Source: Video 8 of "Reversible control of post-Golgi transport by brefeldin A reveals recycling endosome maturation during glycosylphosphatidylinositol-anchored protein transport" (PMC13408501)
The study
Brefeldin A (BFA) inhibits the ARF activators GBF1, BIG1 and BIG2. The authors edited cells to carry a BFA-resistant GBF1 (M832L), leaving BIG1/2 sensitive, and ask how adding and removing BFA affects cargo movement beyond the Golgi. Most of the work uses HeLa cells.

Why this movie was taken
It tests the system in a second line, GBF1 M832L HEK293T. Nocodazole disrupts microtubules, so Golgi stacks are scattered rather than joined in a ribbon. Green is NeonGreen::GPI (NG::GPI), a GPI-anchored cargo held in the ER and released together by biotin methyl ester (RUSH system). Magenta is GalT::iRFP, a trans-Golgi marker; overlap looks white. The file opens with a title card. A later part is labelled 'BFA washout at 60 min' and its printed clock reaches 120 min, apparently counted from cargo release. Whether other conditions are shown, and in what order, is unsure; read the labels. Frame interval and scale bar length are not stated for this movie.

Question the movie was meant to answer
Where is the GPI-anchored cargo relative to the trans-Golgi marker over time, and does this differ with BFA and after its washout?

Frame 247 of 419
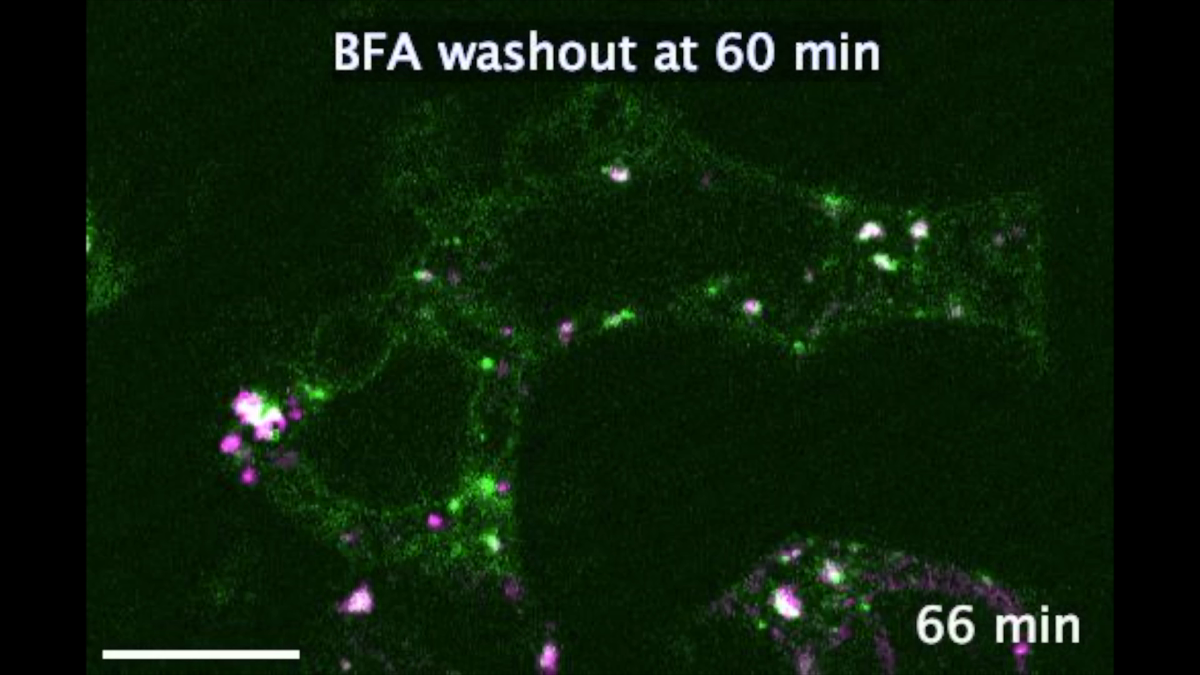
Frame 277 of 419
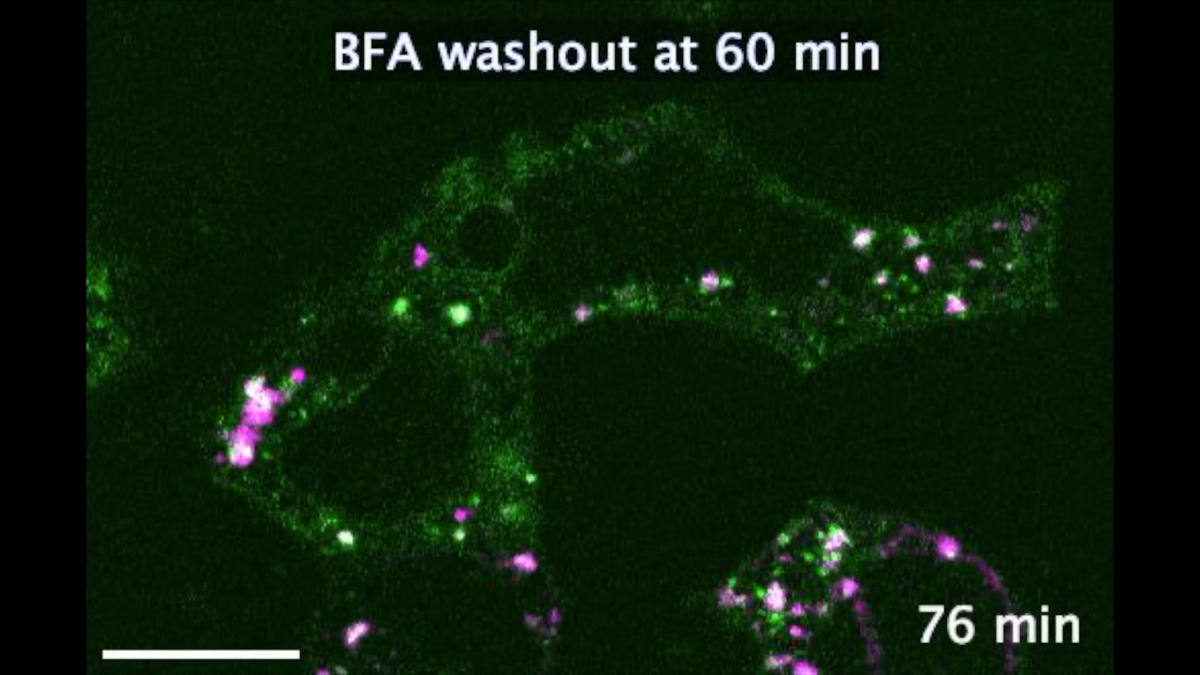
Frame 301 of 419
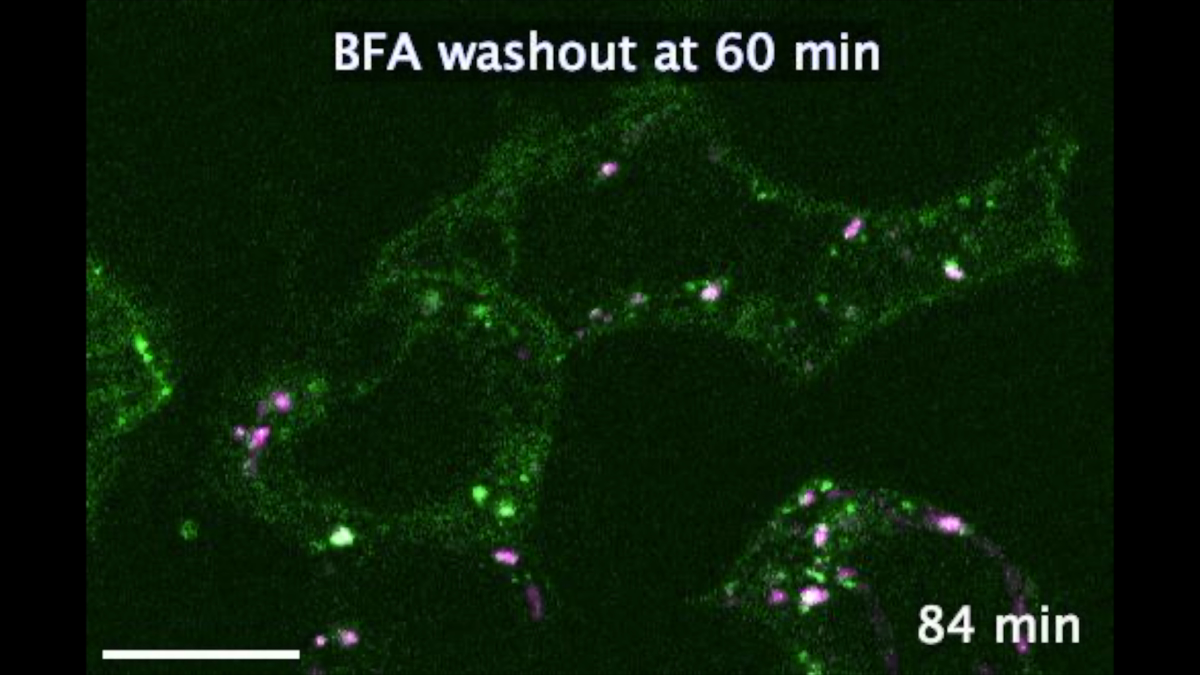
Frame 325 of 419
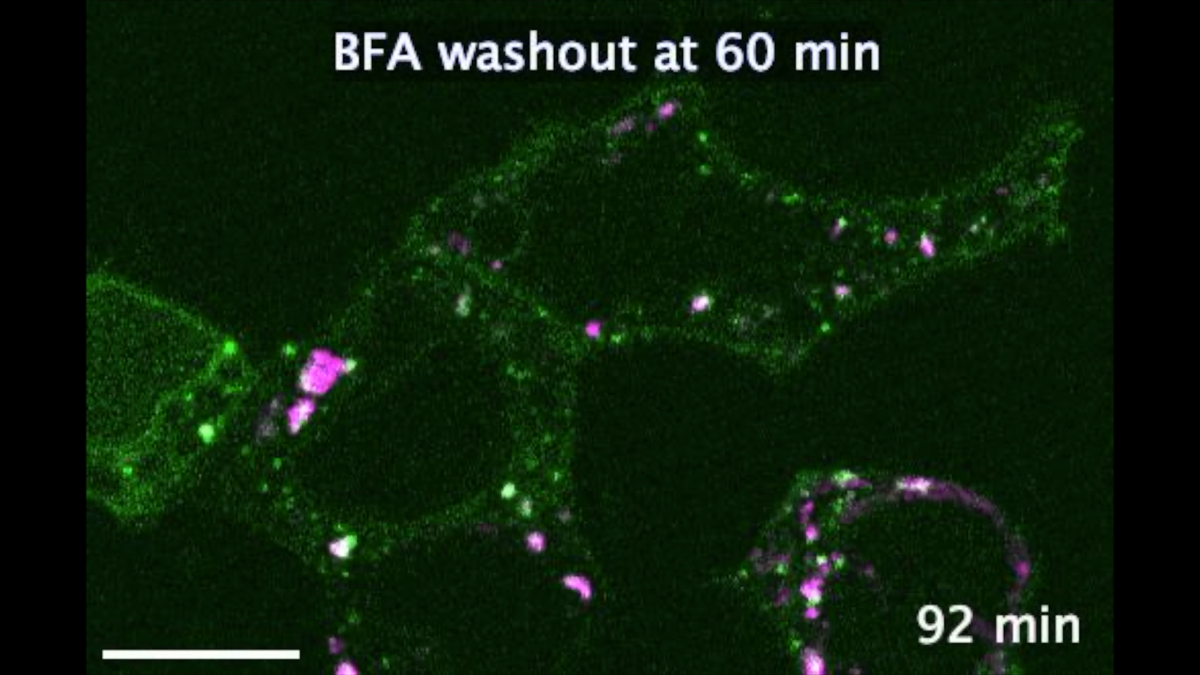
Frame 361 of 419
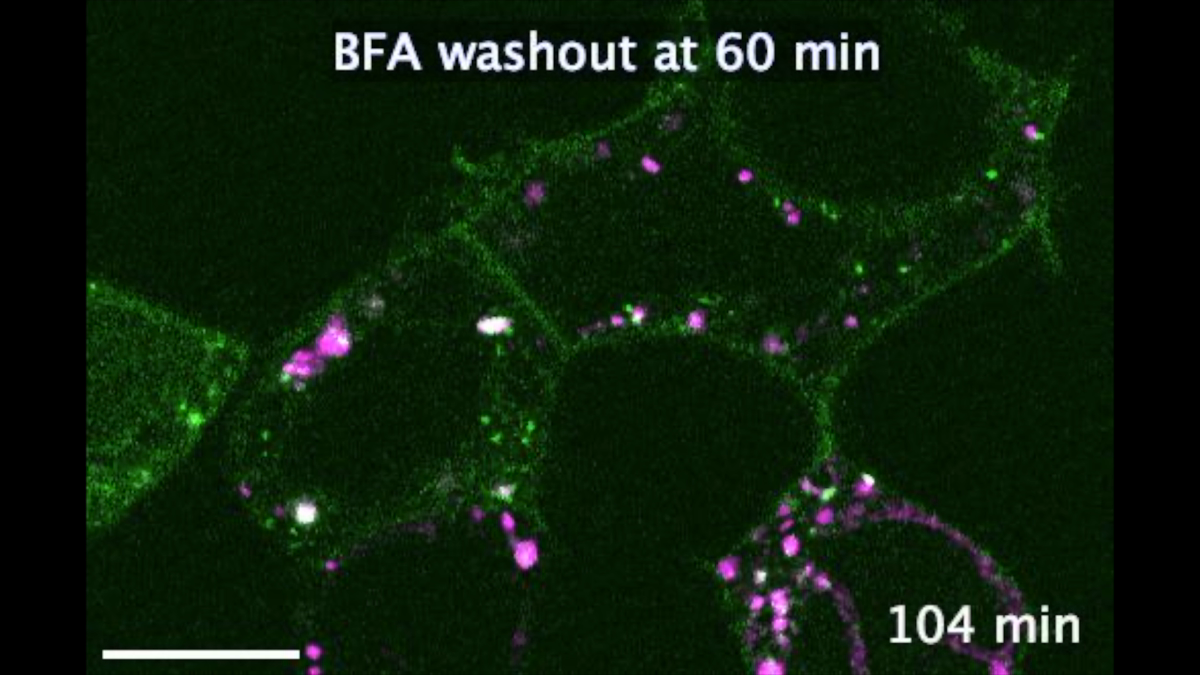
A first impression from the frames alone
Trans-Golgi emptying after washout is strongly asynchronous between touching cells and between stacks. Seen: after the shared washout, most GalT bodies in the upper cell become cargo-poor by 100-120 min. In the left cell, a rod-like body beside the nucleus and a large body below it are still strongly double-positive at 112-120 min. Both cells had the same medium change, so drug removal alone does not easily explain the difference. Inference: cells may differ in BIG1/2 or ARF recovery or in cargo load, or late ER supply may keep refilling the left cell's stacks. Some stacks may also lack an exit domain. The slow stacks could be a distinct class without a competent TGN.

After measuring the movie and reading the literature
Two neighbouring cells clear their Golgi unequally
In one movie, an hour after the drug was removed, the Golgi of one cell still held more cargo relative to its marker than the Golgi of its neighbour, but the slower cell had looked less loaded at drug removal, so this is not shown to be slower emptying and its cause is open.

The deciding test, the same stacks followed through a volume in many cells, is not possible with this movie. It has one slow cell among three measured and a flat image every 2 min.

What is seen: two touching HEK293T cells end differently after the same washout. Over 100-120 min the green/GalT ratio is higher in the left cell than in the upper cell at 10-11 of 11 time points, at every threshold tried. At 110-120 min the left cell's bodies outside its edge cluster read 0.88, the upper cell's 0.49 and the lower right cell's 0.46.

What is not seen is a set of loaded stacks failing to empty. Just before washout the left cell's non-cluster bodies read only 0.34, against 0.95 in the upper cell. They rose to 1.41 at 74-84 min and then fell. Part of that rise is suspect: their GalT area halved meanwhile, and absolute green on them doubled only briefly, at 62-66 min. The rod and lower body also vanish or dim in both channels at 106-114 min, so neither was followed without a gap.

I still favour uneven loading before washout, at about 40%. The left cell had more diffuse green, a longer-lasting nuclear rim and cargo-poor GalT bodies at 60 min. But a draining ER should dim as the Golgi fills, and the diffuse signal rose instead, with a correlation of 0.18; the lower right cell rose slightly too despite low diffuse green. Green puncta without GalT do decline in the left cell, so a GalT-negative source is possible. Focus and movement, about 30%, remain a serious rival. ARF or BIG1/2 recovery is untested because no reporter is present. A class of stacks without an exit domain has little support, and in the one HeLa washout cell nearly all stacks empty together.

The paper says only that HEK293T transport restarts. Supplementary Fig. 6g shows this field, four cells observed, cropped so that most of the left cell is missing, without kinetics. For HeLa it plots a rise and fall after washout and a spread of exit times, 17.3 ± 5.6 min in 76 cells, and wide spread in arrival and exit under BFA with microtubules intact. Variable exit lags are reported elsewhere.

What is left as new is an unremarked contrast between one cell and two neighbours, of a known kind and without an established cause. Its use is as a caution: cargo still in the Golgi after washout does not by itself show slow exit.

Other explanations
1. Focus, movement and changing set of bodies: about 30% as the main cause. For: gaps at 106-114 min, shared GalT-area changes, halving of L's GalT area while its ratio peaks, only 3-6 L bodies per frame. Against: L>U at almost every late time and all four thresholds; a two-channel ratio is less sensitive to focus. The published projection method does not exclude movement out of the stack.
2. Cargo moving back into GalT bodies from a GalT-negative compartment after washout: about 12%. For: fall of green-only puncta in L; the HeLa plot also rises briefly after washout. Against: no such fall in U (54 to 72) or R (10 to 38); no compartment marker.
3. Slower BIG1/2-ARF recovery in L: about 13%. Untested here, no reporter. In Video 9 ARF1/3 return within minutes on 1 HeLa unit each, which says nothing about HEK293T cells.
4. Stacks lacking a competent TGN: about 5%. For: the steady edge cluster. Against: non-cluster L bodies decline; in HeLa, 1 detected stack per frame exceeds 0.7 at 108 and 120 min after label detections are removed.
5. Saturation or threshold: unlikely to set the late difference. GalT mean intensity inside the mask shows no clear bleaching.

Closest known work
Nearest: PMC13408501 (source; opened). Same: GPI cargo rises then falls in the Golgi after washout, with per-cell spread in HeLa. Left as new: only an unremarked contrast of 1 slow HEK293T cell against 2 neighbours.
PMC12508209 (opened, selected passages): Golgi exit has a lag varying between cell types and between samples of one type; no BFA washout or resistant GBF1.
PMC12237403 (opened, selected passages): nocodazole ministacks, RUSH, HeLa/293T, single-cell exit traces; residence time differs by cargo; no washout or neighbour comparison.
PMC9861033 (not opened; abstract in search): exit curves depend on whether the Golgi was empty before restart.

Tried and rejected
My first report's 70% for late ER supply: lowered after the diffuse signal failed to fall during filling and R rose without high diffuse green.
The claim that L lost 38% from peak and U 49%: kept only as ratios; L's peak is inflated by the halving of GalT area.
Whole-mask ratio alone: the edge cluster dominates L, so it was separated.
Nuclear-rim tracing as an ER measure: leaves the nucleus after about 66 min in L and wanders in U; late values discarded.
HeLa 95th percentile and CV at late times: contaminated by white text and scale bar; the frac>0.7 values printed in a check contain them too, so positions were checked.
Tracking rod and lower body: abandoned for gaps.
Literature searches gave no closer match.

